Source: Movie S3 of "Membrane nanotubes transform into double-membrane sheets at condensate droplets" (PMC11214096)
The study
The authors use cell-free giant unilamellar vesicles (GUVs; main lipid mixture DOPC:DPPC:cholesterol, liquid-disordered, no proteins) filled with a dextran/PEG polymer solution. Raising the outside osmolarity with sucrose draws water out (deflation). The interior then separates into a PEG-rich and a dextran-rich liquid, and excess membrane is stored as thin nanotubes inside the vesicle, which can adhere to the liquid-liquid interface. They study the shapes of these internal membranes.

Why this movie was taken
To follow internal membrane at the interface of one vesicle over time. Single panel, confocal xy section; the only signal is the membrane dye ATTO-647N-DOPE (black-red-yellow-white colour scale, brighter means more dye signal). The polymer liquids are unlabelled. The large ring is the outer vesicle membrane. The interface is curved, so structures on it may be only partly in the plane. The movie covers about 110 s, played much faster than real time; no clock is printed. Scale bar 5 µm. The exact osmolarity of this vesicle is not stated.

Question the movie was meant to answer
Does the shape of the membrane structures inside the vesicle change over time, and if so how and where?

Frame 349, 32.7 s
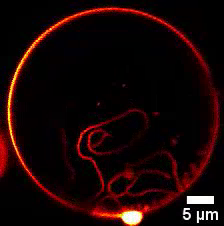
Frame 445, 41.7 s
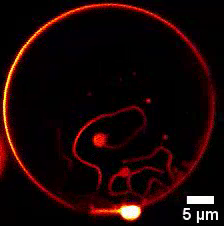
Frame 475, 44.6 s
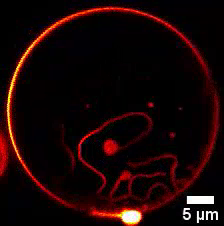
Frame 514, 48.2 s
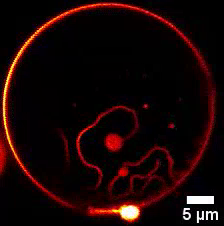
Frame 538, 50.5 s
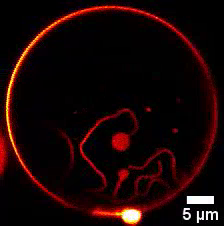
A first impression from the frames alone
A tube spontaneously converts into a flat, filled, round membrane disc after more than 30 s of quiet fluctuation. Seen: a small filled patch appears at about 34 s. It takes in the short end segment and the inner turn, then widens to about 5.5 µm while the attached tube shortens. No general change in the vesicle or the other tubes accompanies the onset. Inference: this is a delayed, local tube-to-sheet transition, presumably over a barrier. Adhesion to the liquid-liquid interface pays for the curved rim. The even fill and steady outline argue against a hollow bud or a tangle.

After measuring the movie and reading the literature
A membrane tube turns into a flat disc
In one protein-free vesicle, the free forked end of one thin membrane tube turns, after about 34 s of filming as a tube, into a small round filled patch that grows as the tube shortens; this is the main result of the source paper, which also plots the waiting period.

What could not be tested comes first. This movie cannot show that the disc is flat or double-layered, that interface adhesion drives it, or that a barrier set the wait: there is no z-stack, no label for the liquids, no stated osmolarity and only one onset. The one quantitative test of mechanism I could run, whether lost tube area equals gained disc area, was inconclusive.

The reader's sighting itself is right, in one tube of one vesicle. For about 34 s a long tube lies coiled, its free end a thin fork. At frames 361-369 a filled knob forms there and then takes in the inner turn. The disc grows smoothly from about 1.4 to 5 um by 70-75 s, area rising nearly linearly. The tube shortens from about 36 to 10.6 um, though traces before 50 s are unreliable. Vesicle diameter does not step. Growth from a point argues against a ready-made sheet turning into view.

Three corrections. The wait is not featureless: the end is branched well before flattening. A second small filled patch is present on a neighbouring tube from the first frame; the fill signal near it rises after 42 s, so the reader's 'no change elsewhere' is not proved. And the automatic onset test fires only at 37.8 s.

One other movie of five opened, S2, shows a forward onset, from an unbranched end; S4 shows the reverse. The captions assign all three to one vesicle, so no independent vesicle was seen starting. S4's last frames resemble S3's first. If S4 came first, an inference, the S3 tube is a collapsed sheet regrowing, and drifting conditions explain the delay about as well as a barrier does.

The source paper contains the finding. Its text says that in Movie S3 the tube branches and then becomes a sheet while shortening, and it calculates metastable tubes behind an energy barrier. Fig. 4A and SI Fig. S11b show this sequence. SI Fig. S6a, whose insets match this vesicle, plots about 100 s without a sheet, then growth to about 7 um. My curve agrees at the same time scale, with an offset of 65-85 s depending on how it is aligned. STED in other vesicles shows the double membrane, and a review repeats the result.

The finding is real, and it is the paper's own headline. Only waiting-time statistics and repeated cycling of one tube remain open.

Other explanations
(1) Delay set by drifting conditions (osmotic, polymer exchange, light): about 0.45. For: S4 shows a disc of about 5.8 um shrinking to a thin coil, and its last frames resemble S3's first, so the S3 tube may be a recently collapsed sheet regrowing. Against: steady vesicle diameter; vesicles were equilibrated before imaging. The order S4 then S3 is inferred from layout; brightness cannot confirm it, because the movies have different display scaling (ring about 182 at the end of S4, 438 at the start of S3). Sheets also form under low-power transmitted light (paper), against photo-oxidation being required; this says nothing about the delay here. (2) Pre-existing sheet turning into plane: about 0.02; steady growth with tube loss. (3) Hollow bud: about 0.03; a mid-plane section would be a ring, the disc is even, but no z-stack exists for this event. (4) Tangle: about 0.02; smooth outline, unlike S7. (5) Focus or display: about 0.01 for the growth at 34-70 s, which is smooth; disc brightness after about 60 s and size after about 75 s are plane-dependent.

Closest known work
Nearest: PMC11214096 (source, opened), the same movie, observation and proposed mechanism; nothing essential is left as new. PMC9965763 (opened): review citing the source's earlier version, nanotubes turn into double-membrane sheets, typically growing from the interior tube ends; no time course in the passages read. PMC6465328 (opened): nanotubes adhere to the PEG/dextran interface under partial wetting, necklace-to-cylinder change at a critical length; tubes only in the passages read. PMC12550850 (search abstract only, not opened): whole deflated adhered vesicles become cisterna-like.

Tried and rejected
Area balance through an implied tube diameter: 147-238 nm from slopes, 255-575 nm from intensities, 115-193 nm from a baseline including a bad trace at frame 349 (62.6 um); the paper's model tube is 93 nm. Inconsistent, so neither conservation nor supply from the outer membrane is claimed. A 2.7-fold time-base error against Fig. S6a: rejected. Automatic fill-based onset: late and with false positives. S4 tracking after about frame 1300 jumps to neighbouring tubes and was discarded; collapse read by eye. First tracker version crashed and was rewritten. Ordering S4 and S3 by bleaching: not possible with different display scaling.

